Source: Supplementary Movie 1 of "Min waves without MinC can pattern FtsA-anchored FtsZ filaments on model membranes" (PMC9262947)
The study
The authors rebuild parts of the E. coli division machinery outside cells, using cell-free protein synthesis (PURE system) with flat supported lipid bilayers or microdroplets, and ask how the Min proteins and membrane-anchored FtsZ affect each other. FtsZ can polymerise and FtsA anchors it to the membrane; MinD and MinE cycle on and off the membrane; MinC is an FtsZ inhibitor that binds MinD.

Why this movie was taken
It is the condition with the full set of proteins. There are no cells. FtsA, MinD and MinE were pre-expressed from one DNA template for 3 h, then ATP, GTP, 0.5 µM eGFP-MinC (green) and 3 µM FtsZ-Alexa647 (magenta) were added and the mix was placed on a DOPC/DOPG bilayer. Conditions are those of Fig. 2c. Single panel, two-channel overlay, confocal time-lapse at 37 °C. Brightness reports the local amount of each labelled protein at the membrane. No clock is printed and the frame interval is not stated. Scale bar 10 µm.

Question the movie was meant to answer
How are MinC and FtsZ distributed on the membrane over time, and how do the two signals relate to each other in space and time?

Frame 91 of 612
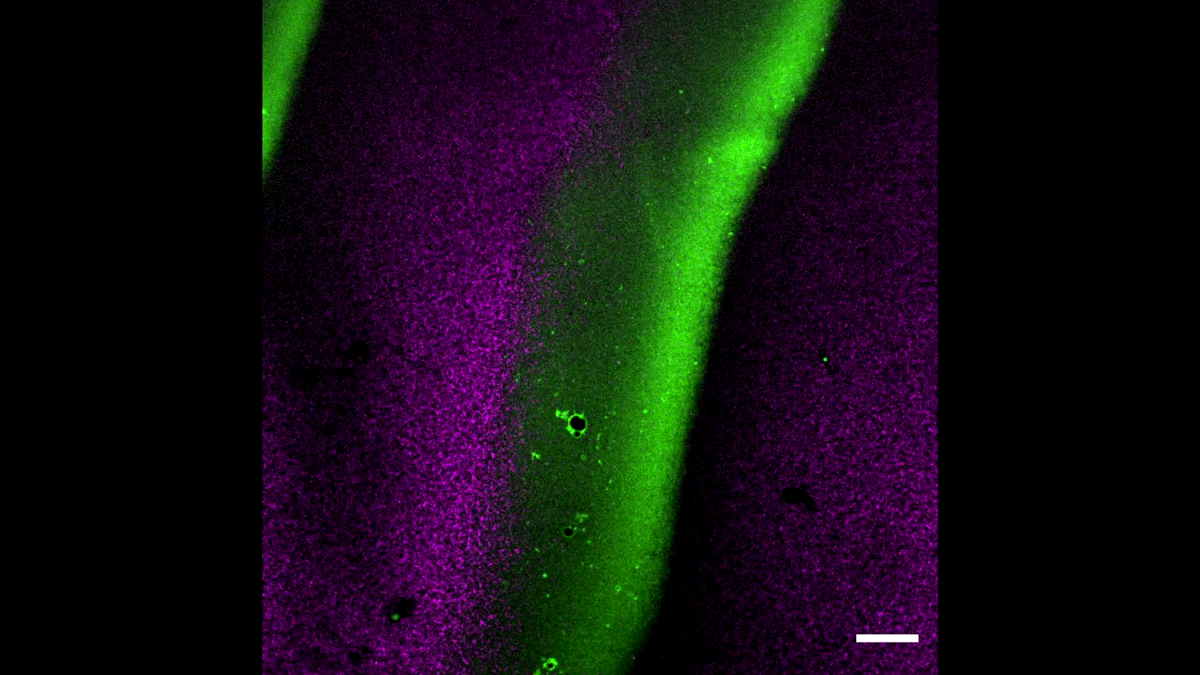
This cell-free system puts two halves of the E. coli division-site machinery on one flat bilayer. FtsZ uses GTP to polymerise, and FtsA tethers the polymers to lipid. ATP-bound MinD binds the membrane and recruits both MinC and MinE; MinE then triggers ATP hydrolysis and releases MinD. In cells, pole-to-pole Min oscillation keeps MinC, and so FtsZ inhibition, low at midcell. On open bilayers, the same chemistry is known to make travelling waves. The experiment asks whether a moving inhibitor can pattern FtsZ; MinD, MinE and FtsA are unlabelled, so MinC stands in for MinD.

The membrane is already patterned, with FtsZ and MinC largely excluding each other. MinC forms a dense band with a dim, graded flank on one side and an abrupt edge on the other; a second band lies roughly 80 µm away. FtsZ is densest just beyond the dim flank, so even modest MinC coincides with its loss. Beyond the abrupt edge both proteins are scarce, and FtsZ rises only with distance.

That asymmetry suggests the dim flank leads, MinE strips MinD–MinC at the sharp rear, and FtsZ reassembles slowly behind. One frame cannot prove motion, so later frames must test that direction.

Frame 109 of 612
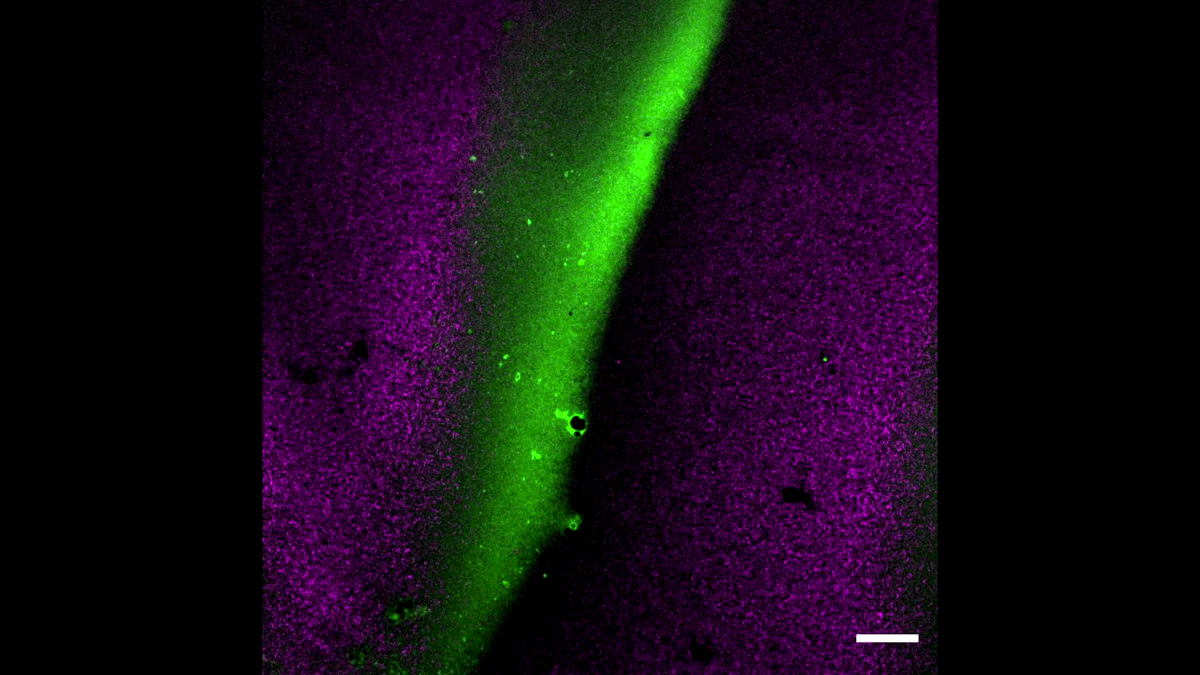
The Min wave is travelling, and the direction guessed earlier holds: the dim MinC flank leads and the sharp edge trails. Membrane defects stay put while the band crosses them, so MinD–MinC is not being carried by flowing lipid; proteins bind ahead and detach behind. The rear advances about 18 µm at mid-field, against roughly 10 µm for the front, so the MinC zone narrows there. Probably MinE-driven release is locally outpacing new binding.

FtsZ responds on both sides. It disappears from membrane newly covered by dim MinC, consistent with MinC breaking up or shortening FtsA-anchored polymers. Behind the rear, it stays scarce next to the edge, then returns on membrane MinC had recently occupied, so inhibition is reversible and reassembly lags MinC's departure. Faint MinC now appears on the far side of this recovering FtsZ, probably the next wave's leading flank.

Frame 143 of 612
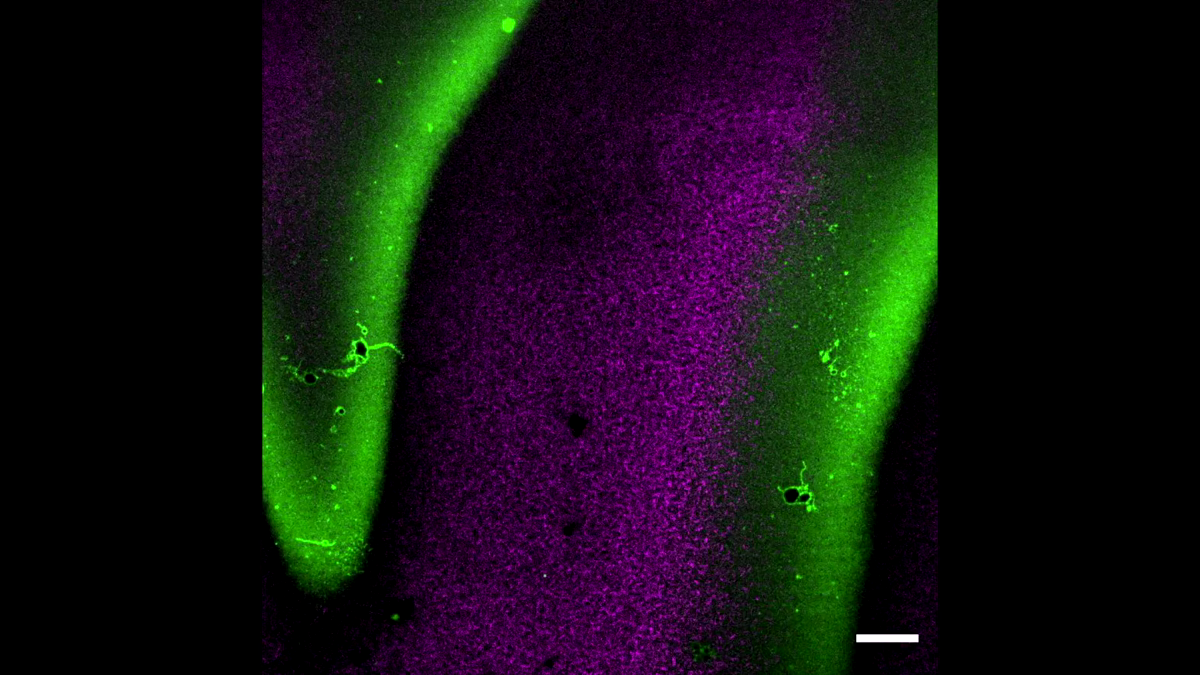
The system has now run through most of a cycle: the faint MinC seen earlier was the next Min wave, which has entered with the same dim front and sharp rear, again about 80 µm behind the first. FtsZ has reassembled on membrane the first wave had just left, including around the defect that sat at its rear edge. FtsZ is densest just ahead of the second front, where it has had longest to recover, and is lost as that front advances.

The first wave also meets another MinC front coming from the opposite side. They fuse into a U around a shrinking wedge of FtsZ, and the closed end then retreats, leaving membrane poor in both proteins. Neither front passes through, probably because MinE keeps each wake temporarily refractory to MinD binding.

MinC lights up threads and rims at defects, probably lipid tubules or vesicles, roughly as the wave arrives, so Min proteins seem to bind these too.

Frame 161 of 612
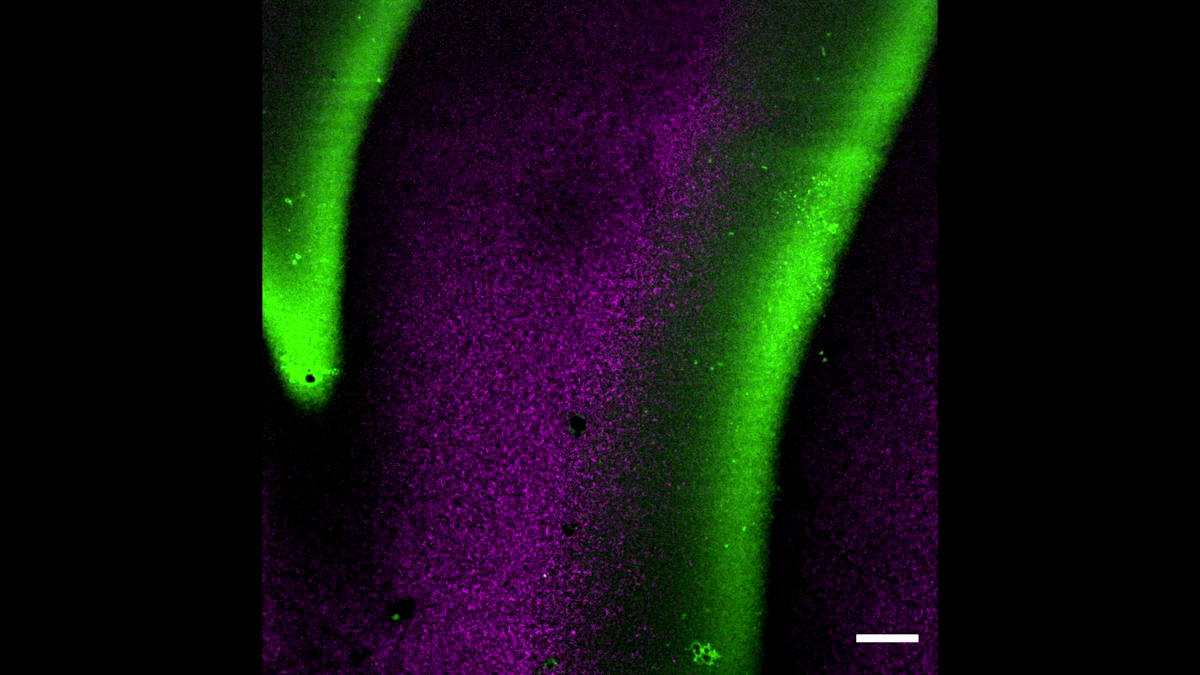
The Min wave now travels with a nearly constant profile. Front and rear of the second wave both advance about 15 µm, so MinD–MinC binding ahead and release behind are balanced here, unlike the narrowing seen earlier in the first wave. The FtsZ zone moves with them: polymers are lost as dim MinC spreads into the densest FtsZ, while a faint FtsZ layer reassembles behind the second rear, repeating the lag seen after the first.

Where the first wave met the opposing front, MinC fills the wedge near the closed end and the FtsZ there is gone. That end retreats about 30 µm, probably because two rears are converging on it, and MinC is brightest there, perhaps as the two fronts' bound pools merge.

MinC also leaves the defect-associated threads once the rear passes, while another defect's rim lights up within the oncoming flank. Min binding to these probable lipid structures therefore appears to cycle with the wave.

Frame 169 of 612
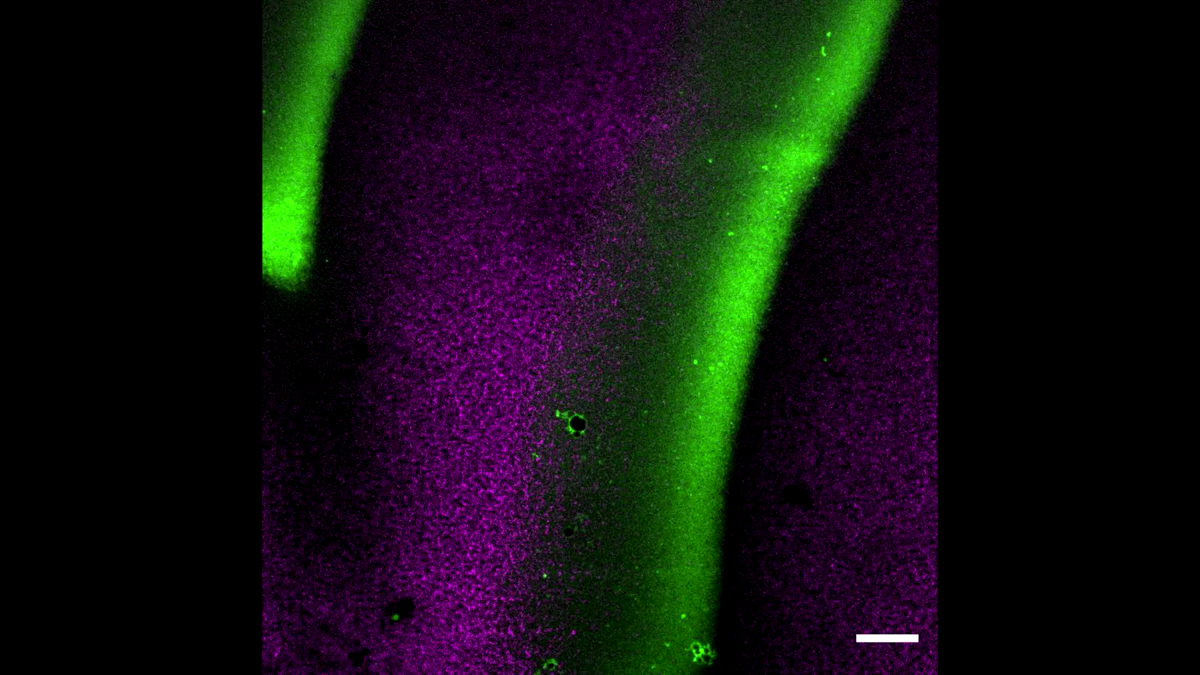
The Min wave keeps its pace: the second wave's rear advances about 8 µm in 8 frames, close to its earlier speed. The dim front and the edge of FtsZ gain slightly more, roughly 9–13 µm, so MinD–MinC binding ahead is now a little faster than release behind and the zone widens. FtsZ again gives way early. Its densest zone thins as dim MinC enters, long before the bright band arrives, so inhibition seems to need little bound MinC. Behind the rear, FtsZ returns as a faint layer that now outlines a defect the band has just uncovered.

The fused end of the first wave retreats about 19 µm, faster per frame than before and at least twice as fast as a single rear. That fits two converging rears closing like a zip. The membrane it vacates still lacks FtsZ, the same lag as before.

A large defect's rim and attached thread light up with MinC in the dim flank, while puncta in the band fade as the rear reaches them. Min proteins probably favour these lipid structures, yet still release in step with the wave.

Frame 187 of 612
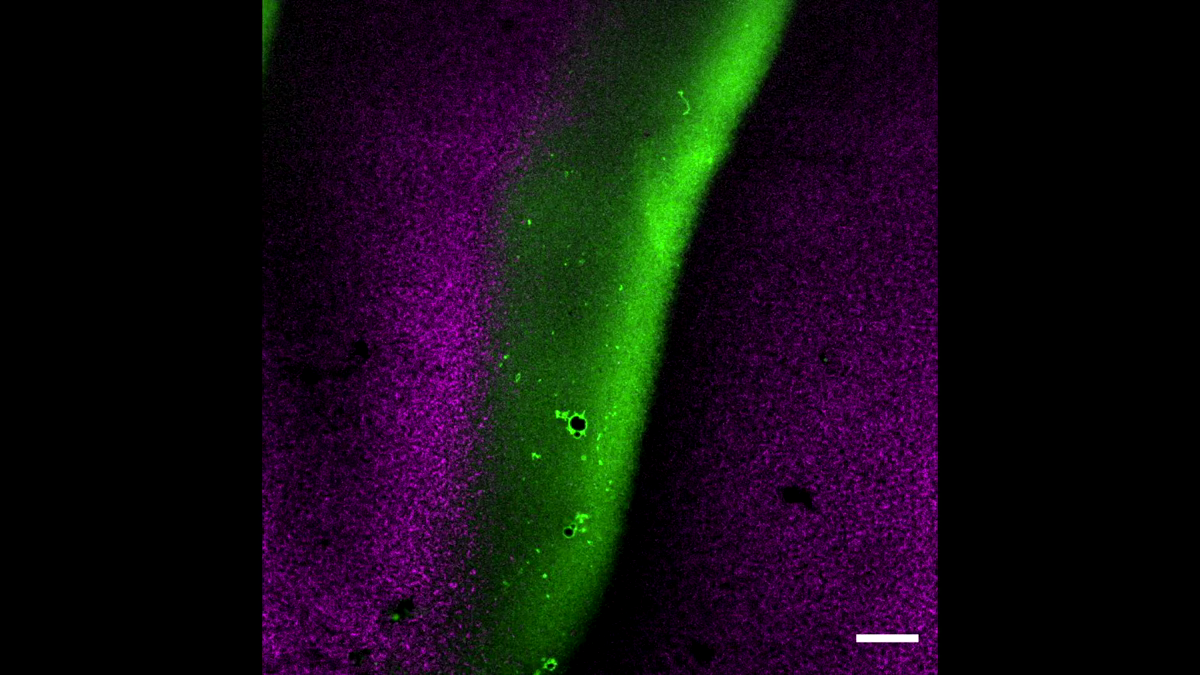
The Min wave keeps moving, but its width is no longer constant. The rear of the second wave advances about 16 µm in 18 frames at mid-field, still near 1 µm per frame, and its front keeps up there. Lower down, the front gains only about 10–13 µm against 15–17 µm for the rear, so the MinC zone narrows there, which limits the earlier constant-profile reading. Release probably outpaces new binding locally, perhaps because the front is reaching membrane still recovering from the first wave.

Between the two waves, the dense FtsZ zone is squeezed: its near side is lost to advancing MinC, while FtsZ slowly reappears behind the departing first wave. Behind the second rear, FtsZ is visibly denser than before and returns roughly 8–15 µm back. At this wave speed, that implies a reassembly lag of about 8–15 frames.

MinC brightens on rims and threads as the flank thickens. A defect cluster lit at the previous rear is now dark, again showing reversible binding.

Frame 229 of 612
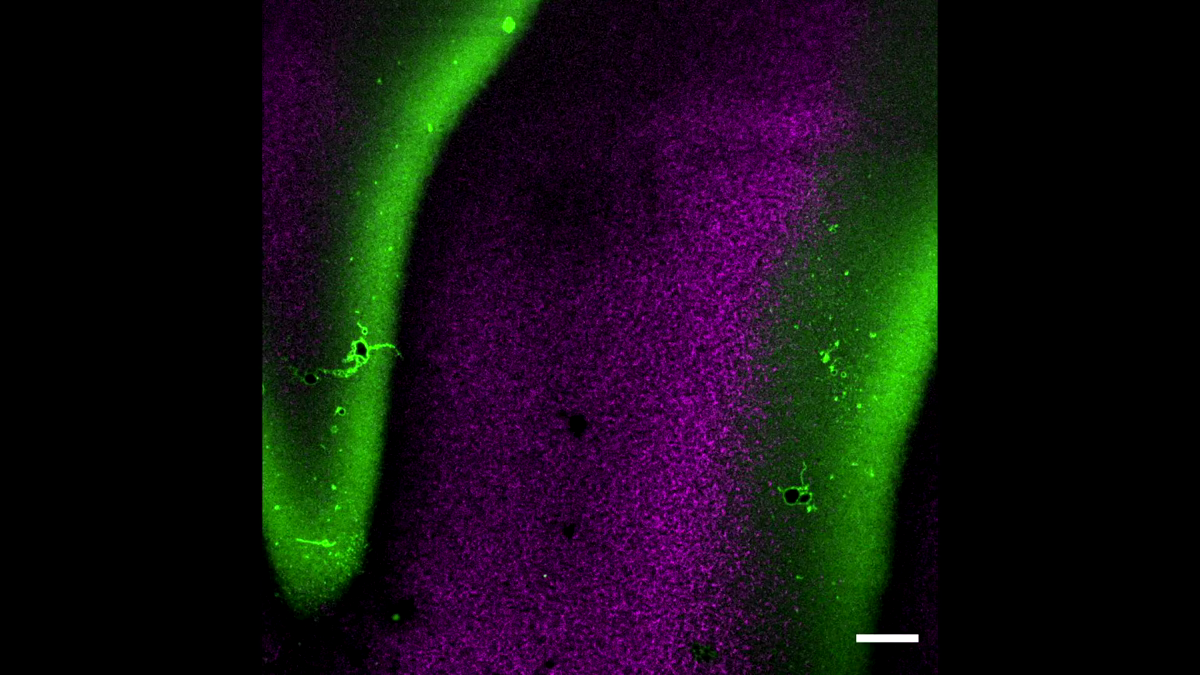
The Min system has run another cycle. The second wave's rear crosses about 44 µm at mid-field in 42 frames, still near 1 µm per frame, and a third wave has entered about 85 µm behind it. The pattern now nearly repeats that of frame 143, so the period is about 86 frames. The second wave also repeats the first's fate: it fuses with an opposing front, MinC fills the lower FtsZ wedge, and the closed U retreats.

MinD–MinC release is not uniform. A bulge of MinC in the upper rear lingered after neighbouring membrane had cleared, then detached quickly, smoothing the edge. FtsZ remains scarce where that bulge had been, so its recovery seems to follow the local time since MinC left. Between waves, FtsZ density climbs right up to the third front, suggesting the next inhibition arrives before FtsZ assembly reaches a plateau.

Defect rims lit earlier are dark, while others light up in the third flank. One thread keeps MinC slightly past the rear, so release there may lag.

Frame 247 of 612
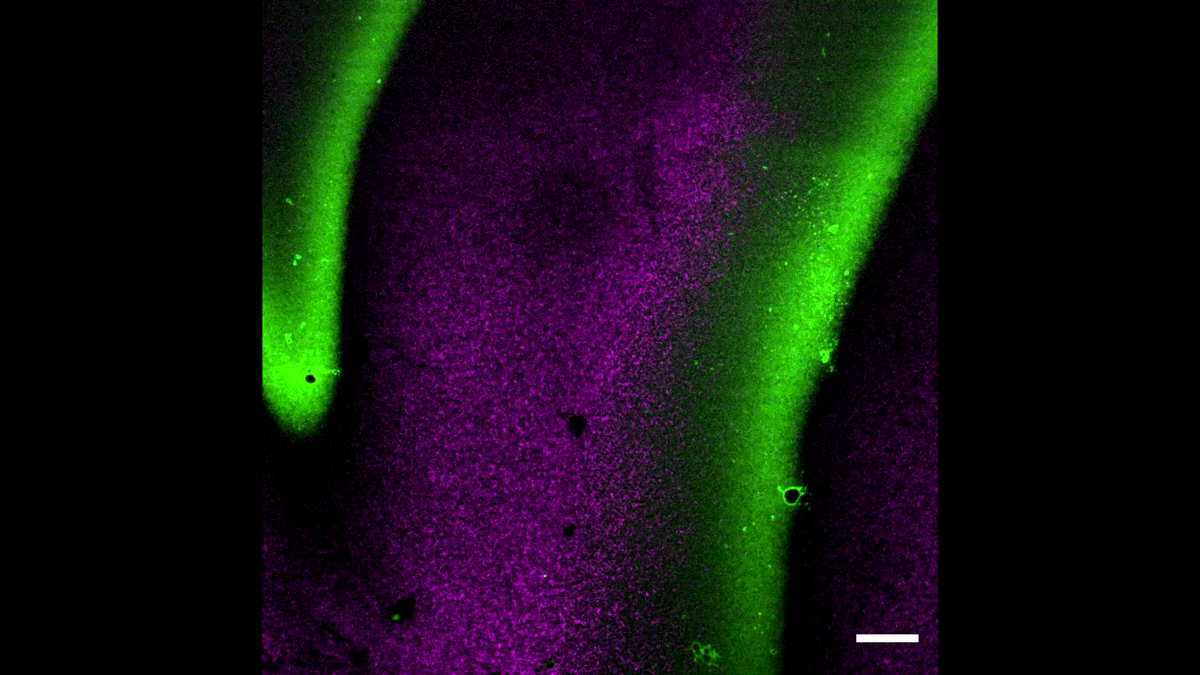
The Min pattern keeps cycling, and FtsZ recovery seems to be set by time since MinC left rather than by distance from the wave. The third wave's rear advances about 15–17 µm in 18 frames, close to earlier waves, while the second wave's rear near its fused end gains only about 9 µm. The fused end itself retreats about 28 µm. FtsZ reappears roughly 6–9 µm behind the slower flanks but about 20 µm behind the fast closed end. Divided by local speed, these gaps all imply about 7–14 frames, probably the time FtsZ needs to reassemble on FtsA.

MinC concentrates at the closing end, consistent with merging bound pools, and the FtsZ inside the U is lost. Dim MinC from the third wave also erodes the densest FtsZ.

Threads and vesicle-like rims lose MinC as rears pass, though one cluster stays lit slightly behind the third rear, again suggesting slower release there. FtsZ still looks thin where the earlier bulge lingered, but a fixed optical shading could contribute.

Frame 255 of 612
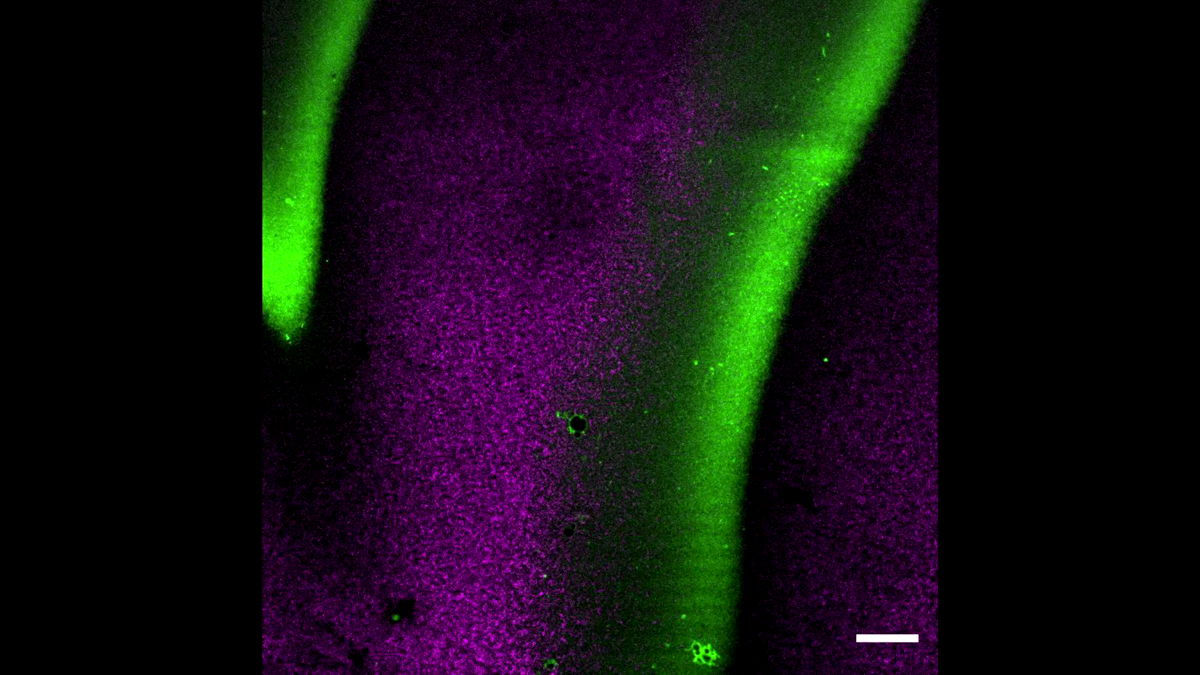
The third Min wave keeps a steady pace, its rear gaining about 8–10 µm in 8 frames, while the second wave's fused end retreats about 15 µm. That is nearly twice a single rear's speed, again fitting convergent release.

FtsZ is losing ground to dim MinC: the dense patch along the upper front has thinned, and its edge lower down has shifted by roughly 10 µm. Recovery is dated well by a large defect that lay at the third rear. Its MinC rim is now dark, and sparse FtsZ already surrounds it about 8 frames later, within the earlier lag estimate. Behind the fused end, FtsZ returns only about 20 µm away, also roughly 12 frames.

A dark defect gains a MinC rim while FtsZ still lies nearby, suggesting that such edges bind Min proteins early. The cluster that stayed lit behind the rear has cleared to one spot that is still bright. A straight step in the upper flank keeps the height it had at frame 247 while the wave moves past, with FtsZ lingering on the side where MinC is dimmer, so it probably marks a lasting difference in the membrane.

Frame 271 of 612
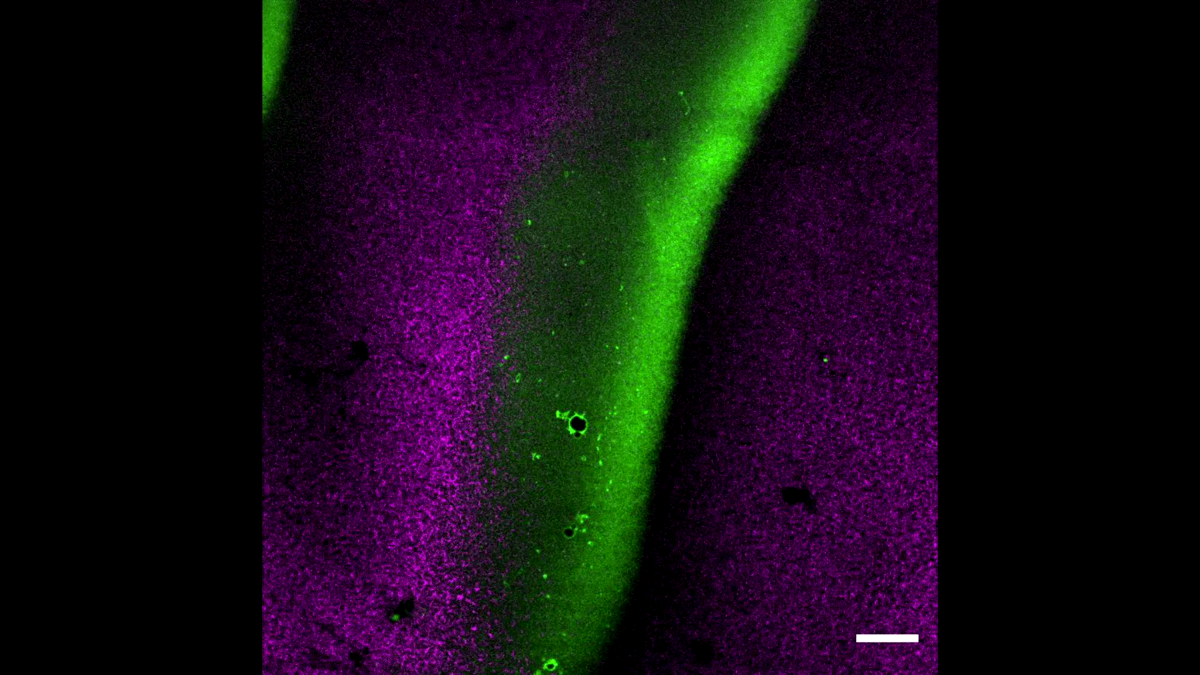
The third Min wave keeps advancing, but its leading flank is spreading fastest in the upper field. There the edge of FtsZ retreats roughly 24–30 µm, while the dense MinC rear gains about 16–18 µm. This leaves a broad shelf of dim MinC nearly free of FtsZ, again suggesting that little bound MinC is enough to inhibit it. The wave has moved past the straight step, which remains at its former height and is fading there, as expected of a fixed membrane feature and not of a joint between wave segments.

Release at defects is uneven. The flower-like cluster at the rear has lost its MinC, but the single spot behind the band remains lit about 23 µm behind, hardly dimmer than before, with FtsZ reassembling around it. Some MinC is probably trapped there.

FtsZ now forms a continuous layer outlining the uncovered defect. The second wave has almost left the field, and FtsZ is returning in its wake while the third front erodes the opposite side.

